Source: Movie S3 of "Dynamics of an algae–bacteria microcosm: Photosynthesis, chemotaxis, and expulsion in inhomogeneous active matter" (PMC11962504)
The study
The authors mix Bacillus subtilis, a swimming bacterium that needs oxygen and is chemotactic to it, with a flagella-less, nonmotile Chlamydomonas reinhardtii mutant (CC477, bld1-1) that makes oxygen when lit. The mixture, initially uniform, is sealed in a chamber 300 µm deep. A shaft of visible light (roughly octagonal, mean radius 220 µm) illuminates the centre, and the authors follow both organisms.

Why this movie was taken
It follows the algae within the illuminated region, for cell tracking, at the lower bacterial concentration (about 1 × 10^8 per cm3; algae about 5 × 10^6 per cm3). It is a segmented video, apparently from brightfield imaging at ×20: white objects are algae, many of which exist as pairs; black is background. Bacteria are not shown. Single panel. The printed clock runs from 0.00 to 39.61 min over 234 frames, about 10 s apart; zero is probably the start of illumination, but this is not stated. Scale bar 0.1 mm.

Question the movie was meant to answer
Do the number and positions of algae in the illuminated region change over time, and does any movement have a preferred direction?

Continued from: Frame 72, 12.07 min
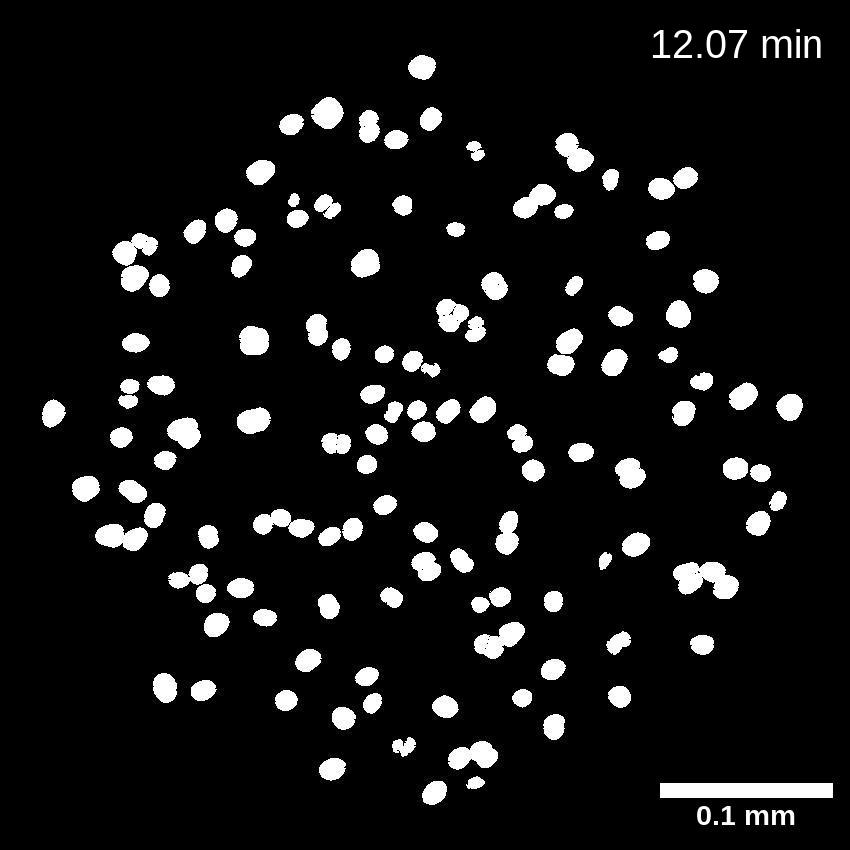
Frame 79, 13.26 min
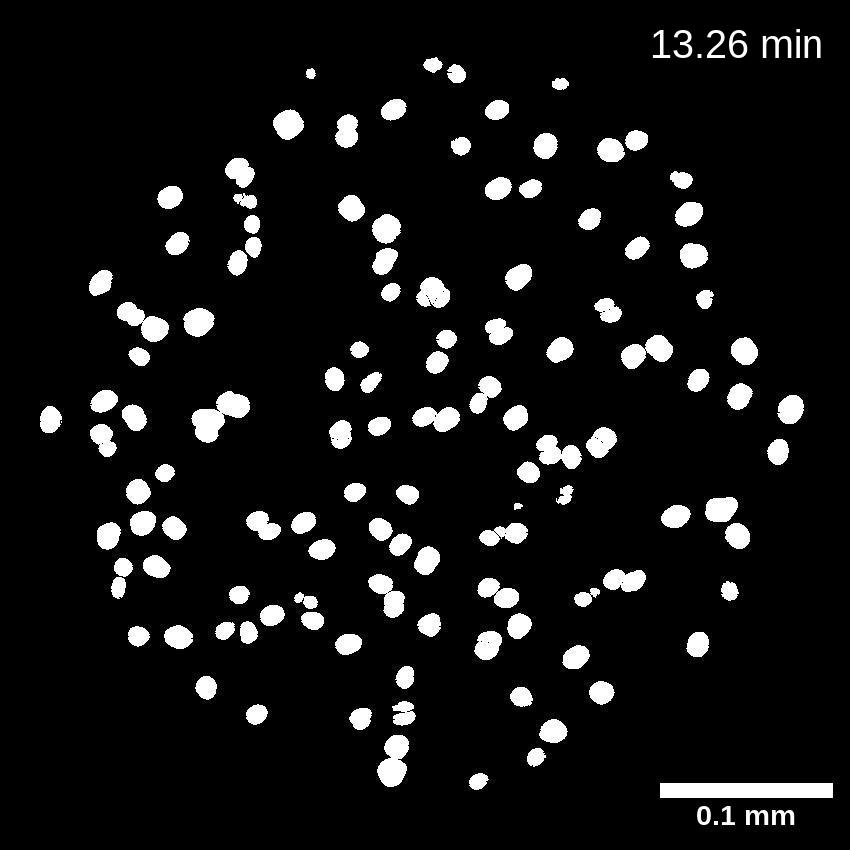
The algae gather and then appear scattered again, still as passengers of the stirred fluid. During the first minute, about ten cells around the disc's centre draw into a compact arc. Above and left of it, a touching pair slides about 30 µm, fairly steadily and mostly around the disc, lining up with a large cell and two singles. Nonmotile cells have no obvious way to do this themselves, so slow converging flow or bacterial pushing is likely, though projection across depths exaggerates crowding.

In the last ten seconds, the arc breaks up and most of the loose cells move. Left of centre, a large cell shifts about 20 µm outward, while a pair moving outward meets a trio moving inward. Cells that have held their places stay put, which excludes slip. This is the third such isolated jump, each several times larger than the steps around it, so a pause in the recording is much likelier than a bacterial burst.

Before that step, the average drift remains outward, about 2 µm per minute, with a similar anticlockwise creep. I count just over 130 objects, down from about 140, so the loss continues. The inner count falls too, from about 38 to 32, although the centre is still well populated.

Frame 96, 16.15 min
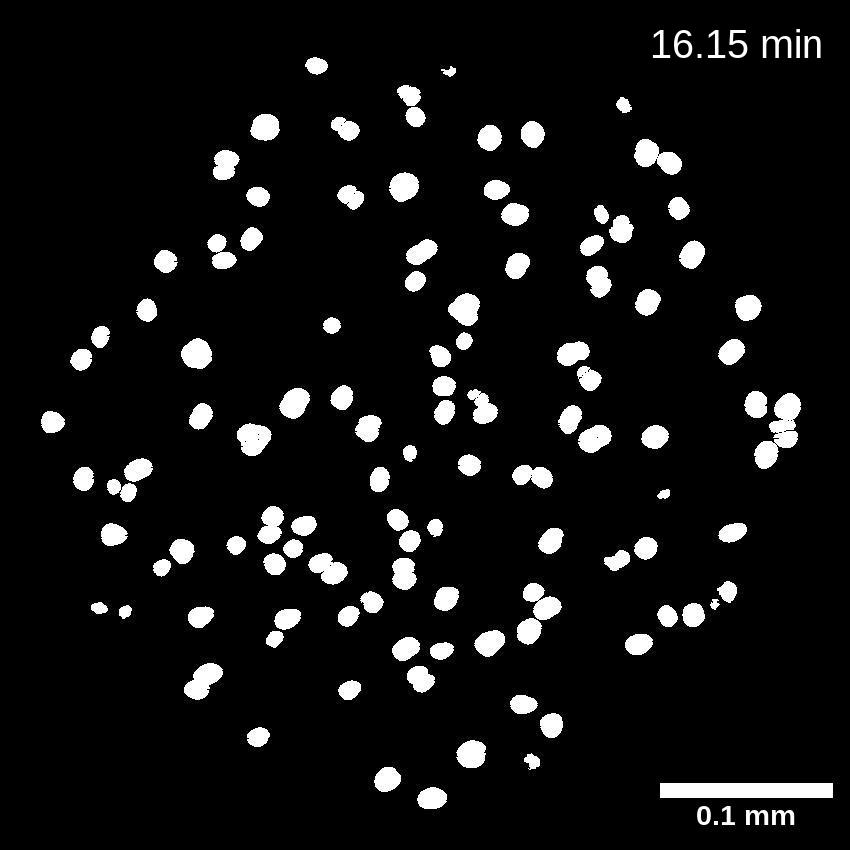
The light shaft keeps losing algae, while the clearest shared motion is now circulation around the disc rather than outward travel. Averaged over all cells, the algae creep anticlockwise by nearly 4 µm per minute, and the outward drift falls to about 1 µm per minute, barely distinguishable from none. I count roughly 125 objects, down from just over 130. The left-hand rim crowd thins from about 15 objects to 10, consistent with cells leaving the light, although vertical movement and merged outlines still contribute.

Below centre, a large cell slides about 45 µm around the lower rim in the same sense as this circulation, fastest in the first half minute and then stalling. A neighbour drifts nearly 30 µm outward and ends at the rim. Left of centre, though, a touching pair moves about 35 µm inward and a trio follows by nearly 30 µm, so some cells are carried toward the bright core. A slow rotating flow, whether driven by bacteria or by the chamber, with patchy pushing on top would produce this mixture; a purely radial push would not.

Right of centre, several cells briefly line up, then separate, so that grouping too was transient. The inner 100 µm keeps about 30 cells, so the loss comes from the outer disc.

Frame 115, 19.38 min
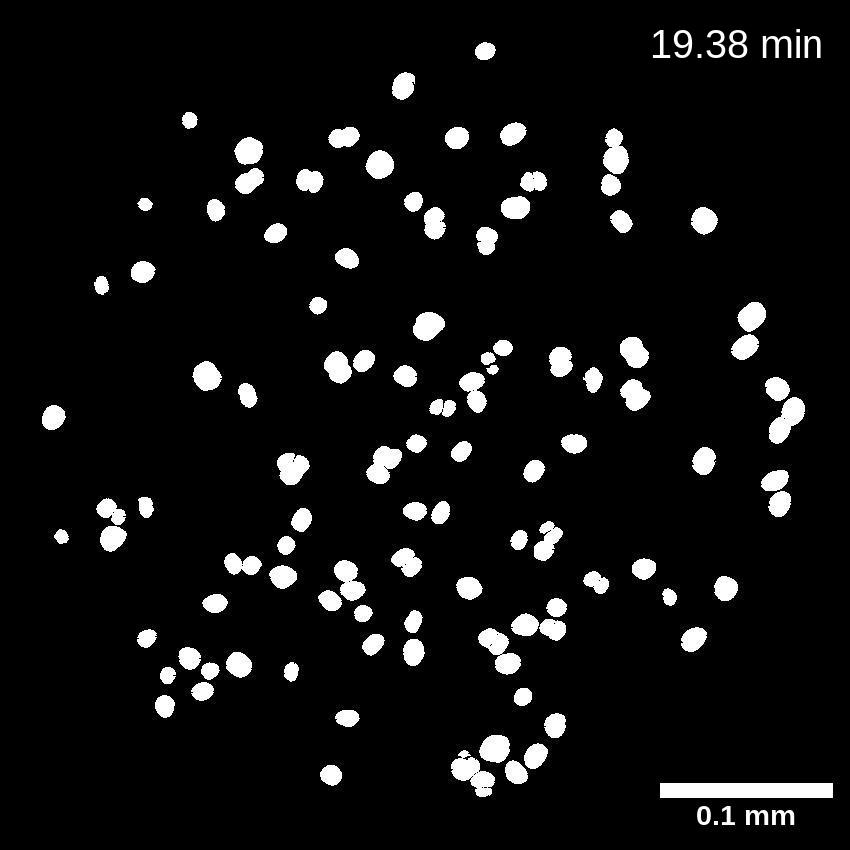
The algae sort into those the fluid still carries and a few that seem held fast. Two single cells, one at the left rim and one at the lower rim, stay within about 3 µm for over three minutes, probably stuck to a wall or in quiet fluid. They rule out sample slip here, so the movements around them are real.

Left of centre, a touching trio drifts slowly by about 20 µm for two minutes, then reverses and ends about 45 µm away, closer to the centre. Roughly half of that return falls in the single step at 18.7 minutes, when nearly all loose cells jump at once and recording time is again probably missing; the rest follows over the next forty seconds. The trio therefore does reverse, but its apparent burst of speed is not reliable. Above centre, a large cell moves nearly 20 µm outward. Averaged over all cells, the drift is outward by just under 2 µm per minute, with an anticlockwise creep of similar size.

Late on, about eight cells crowd at the lower rim, including small ones that may have changed depth or entered from the dark, while the upper-left and upper-right margins thin. I count just under 120, barely below 125, and the centre remains occupied: redistribution outweighs loss.

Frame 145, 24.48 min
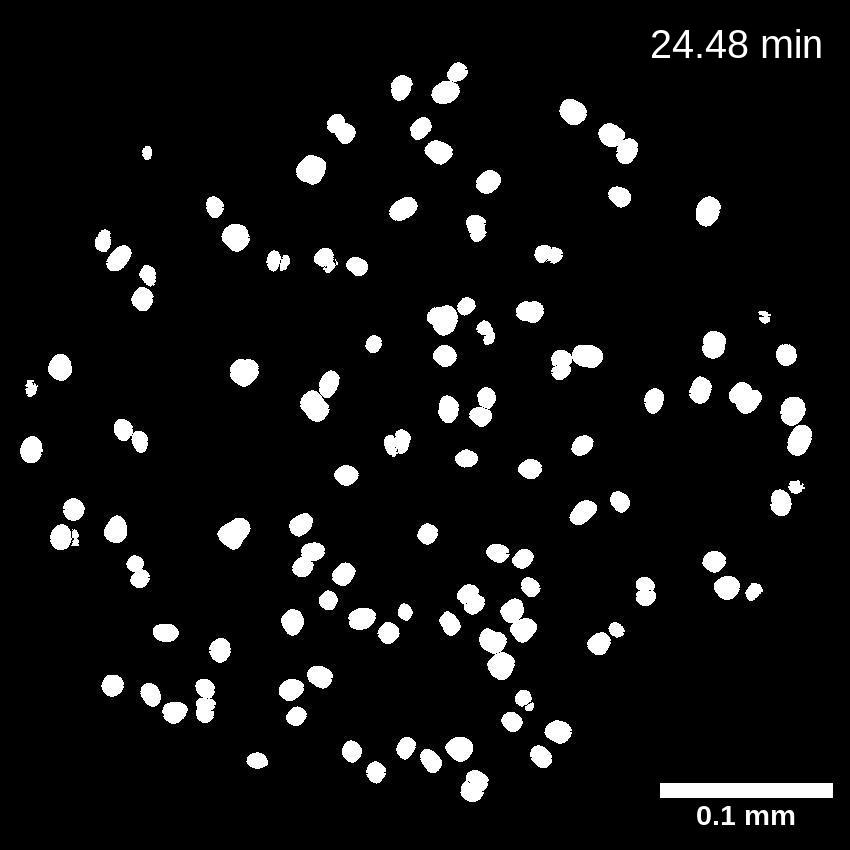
The algae are still being stirred, but the inner part of the light is now thinning faster than the whole disc. Within about 100 µm of the centre I count about 25 objects, down from about 30, while the total holds near 115–120. Numbers this small could still reflect chance. Averaged over all cells, the outward drift is under 1 µm per minute here, and the anticlockwise creep of about 2 µm per minute is the clearer shared motion.

The touching trio left of centre reverses again, sliding about 50 µm over five minutes, mostly outward. A large cell just above it instead loops upward and back, ending about 20 µm nearer the centre. Steady radial flow alone would not do both; eddies or bacterial pushing superimposed on a weak outward drift probably could. Another field-wide jump at 24.3 minutes probably marks missing recording time.

At the lower rim, the crowd lasts beyond 22 minutes, then spreads into a loose arc. Of the two cells that had held still, the left-hand one leaves its place after about 22.5 minutes and moves inward by about 20 µm, so its attachment was temporary. The lower one stays within a few micrometres throughout and is probably stuck to a wall.

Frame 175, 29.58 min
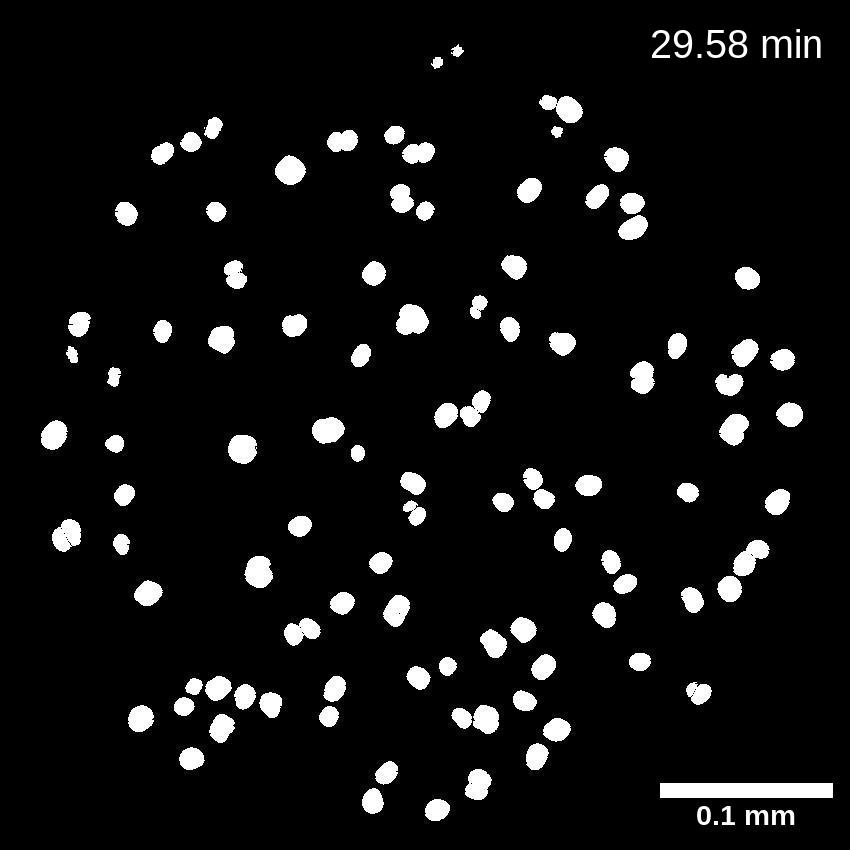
The algae now divide between strongly carried cells and cells that scarcely move. Among those followed throughout, 19 move outward by more than 10 µm and five inward, and the average outward drift is about 1.5 µm per minute. In the crowd below centre, a pair moves outward about 50 µm by 27 minutes, then slips back about 10 µm as the crowd opens up. Right of centre, a pair moves outward about 35 µm after 26 minutes, past a nearly stationary neighbour. Left of centre, cells instead travel mostly around the disc: a large cell covers about 45 µm, while the touching trio first shifts about 20 µm the opposite way, stalls, then reverses for about 45 µm. Some 17 µm of that falls in the last ten seconds, another field-wide jump that probably hides unrecorded time. Patchy bacterial pushing on top of slow outward and circulating flow probably carries these cells.

Several right-rim cells, and three near the centre, stay within a few micrometres of their starting points. They may adhere to a wall or lie in quieter fluid, and they rule out sample slip.

I count about 110 objects, down from nearly 120. The inner 100 µm falls from about 25 to 20, proportionally more than the disc, so the core's thinning continues, though on small numbers.

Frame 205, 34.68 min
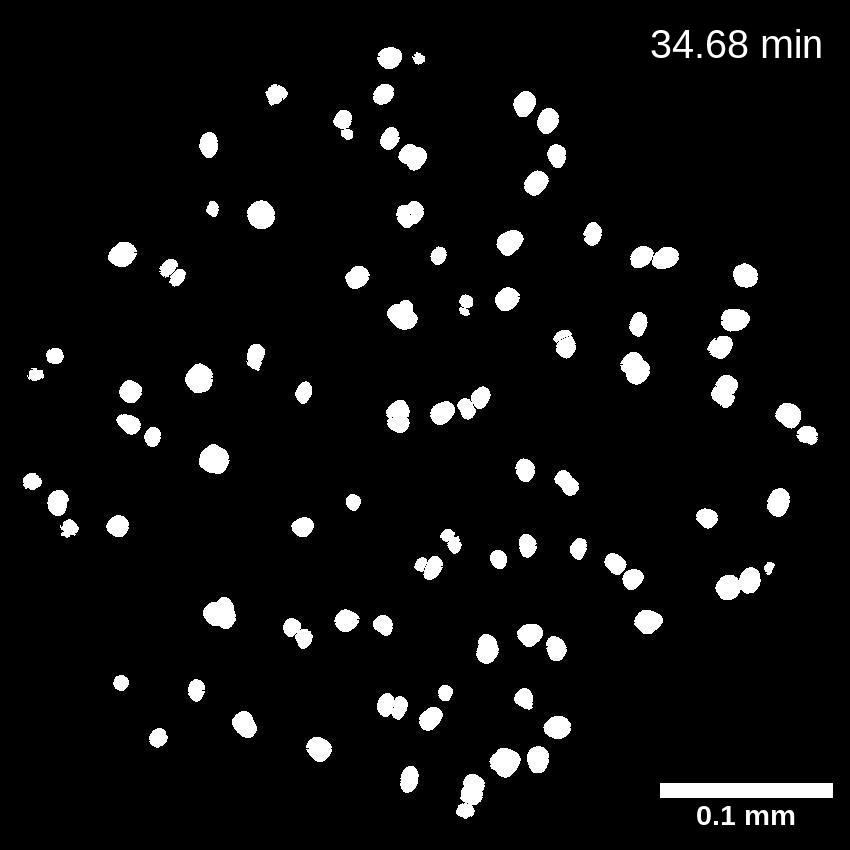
The light shaft is still slowly losing algae, with a small net outward drift beneath movements in every direction. Averaged over all cells it is about 1 µm per minute, and 15 of those followed throughout move outward by more than 10 µm against six inward. I count about 100 objects, down from 110 and about half the early number. Much of this loss is at the lower left, where a crowd of about eight opens out to roughly five as some cells disappear at the rim. The inner 100 µm still holds about 20, so the core has not cleared.

Just below centre, two neighbouring groups move outward together by 30–40 µm, fastest at the end. Meanwhile, a touching pair left of centre appears to travel about 40 µm inward and lines up with three cells that hardly move. Large cells farther left drift 15–30 µm, mostly around the disc. Bacterial pushing or shifting eddies probably cause this uneven transport.

The stirring itself is weakening: wandering over a minute is now about 10 µm, close to its level at the start. Fewer or less active bacteria in the light would explain that, but exits into the dark and the bacteria themselves cannot be followed here.

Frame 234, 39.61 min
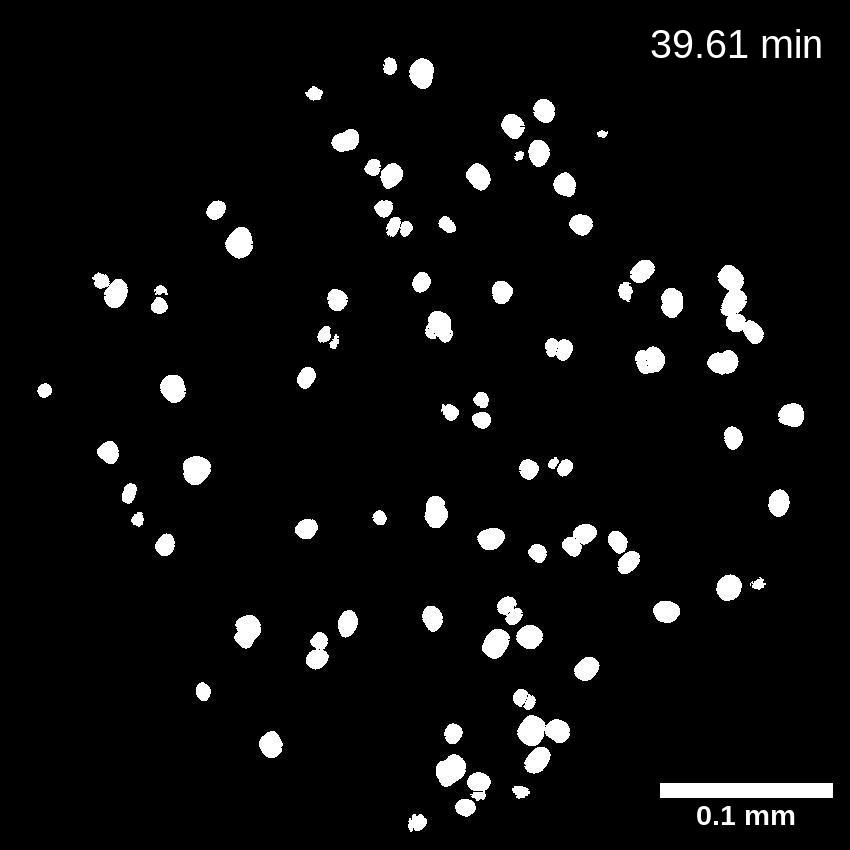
The stirring that carries the algae has died back to its starting level, and the loss from the light has almost stopped. Cells wander only about 8 µm in a minute, roughly half the distance they covered at 11–13 minutes. The average outward drift is now indistinguishable from zero; only a slow anticlockwise creep remains. I count just over 90 objects, down from just under 100 and less than half the early number. About 18 lie within 100 µm of the centre, matching that zone's share of the disc, so no hole has formed. The left and lower-left margins thin most, while the lower rim remains crowded.

The clearest single trip begins near the centre: a touching pair slides about 60 µm toward the lower rim in uneven steps, partly in a field-wide jump soon after the start, while the three cells that were lined up with it barely shift. Large cells left of centre drift 12–17 µm outward, yet several right-side cells stay fixed.

The rise and fall of the stirring is what a gathering and later fading of bacteria in the light would produce. If oxygen draws them in, the algae's photosynthesis indirectly drives their own dispersal. Bacteria are unseen here, however, and vertical movement, segmentation and the absence of a dark or bacteria-free control leave the cause unproven.

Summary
The nonmotile algae are passengers. When lit they should release oxygen, which probably draws in *B. subtilis*; collisions and stirred flow would then move the algae. Bacteria and oxygen are not shown here. In the companion Movie S1, at the same cell concentrations, bacterial fluorescence in the light rises about fourfold in 10 min and then fades, which supports the link.

At 0 min about 200 algae fill the light shaft patchily. For about 5 min they wander roughly 9 µm per minute, several times thermal motion, with no common direction, and the count holds. Stirring then strengthens to about 15 µm per minute at 10–13 min and declines to about 8 by the end. The average drift follows it: near zero at first, about 3 µm per minute outward from 7 to 13 min, about 1 later, and zero in the last 5 min. From about 8 min the algae also creep anticlockwise by 1.5–4 µm per minute. Numbers fall to about 185 at 7 min, 147 at 10.5, 125 at 16, 110 at 29.6 and just over 90 at 39.6. The outer disc thins first and the core later; no central hole forms. Seven isolated field-wide jumps (7.0, 9.4, 13.3, 18.7, 24.3, 29.6 and 34.9 min) are probably unrecorded pauses, so true elapsed time is probably somewhat longer than the clock.

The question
Yes, with limits. The number falls by more than half: compare 0.00 and 4.93 min (about 200) with 10.54, 19.38 and 39.61 min. Positions change throughout, apart from several cells that hold still for most of the movie and show that the sample did not slip.

There is a preferred direction, but only on average. Between 7 and 13 min two to seven times as many followed cells move outward by more than 10 µm as inward, yet inward, circling and reversing trips remain common. The drift is small beside individual wandering, and an outward drift that rises with distance from the centre could thin the disc without a hole. Vertical loss and segmentation contribute to some drops. In Movie S1 the lit core loses about half its algae by 40 min while the whole field keeps its total, which favours sideways displacement. No bacteria-free or dark control is available, so the cause stays open.

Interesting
1. Loss and outward drift rise and fall with stirring. Loss starts after about 5 min, is fastest at 7–10.5 min and slows as stirring fades. Tracer diffusion grows with bacterial density in other suspensions [PMC11509676], so the algae may be reporting a bloom and decline of bacteria in the light; fewer algae would make less oxygen, a possible negative feedback. Confidence: high in the timing, moderate in the link, low in the feedback. Test by imaging oxygen and bacteria together with the algae, adding a photosynthesis inhibitor, or omitting bacteria.

2. Neighbouring cells differ sharply in mobility; a few stay within several micrometres for 30 min or more while others travel 35–50 µm in five. This could reflect wall adhesion or depth-dependent flow. Confidence: high in the difference, low in the cause. Test with three-dimensional tracking and passive beads, which would also show whether the anticlockwise creep is a bulk flow.

3. Some touching pairs and trios turn and travel intact (2.4, 10.5, 19–30 min), while other contacts separate (4.9, 6 min). The intact ones may be sisters held by mother-cell wall, and such larger bodies might disperse differently. Confidence: moderate. Test with wall staining, or by adding hatching enzyme to separate them and comparing dispersal.

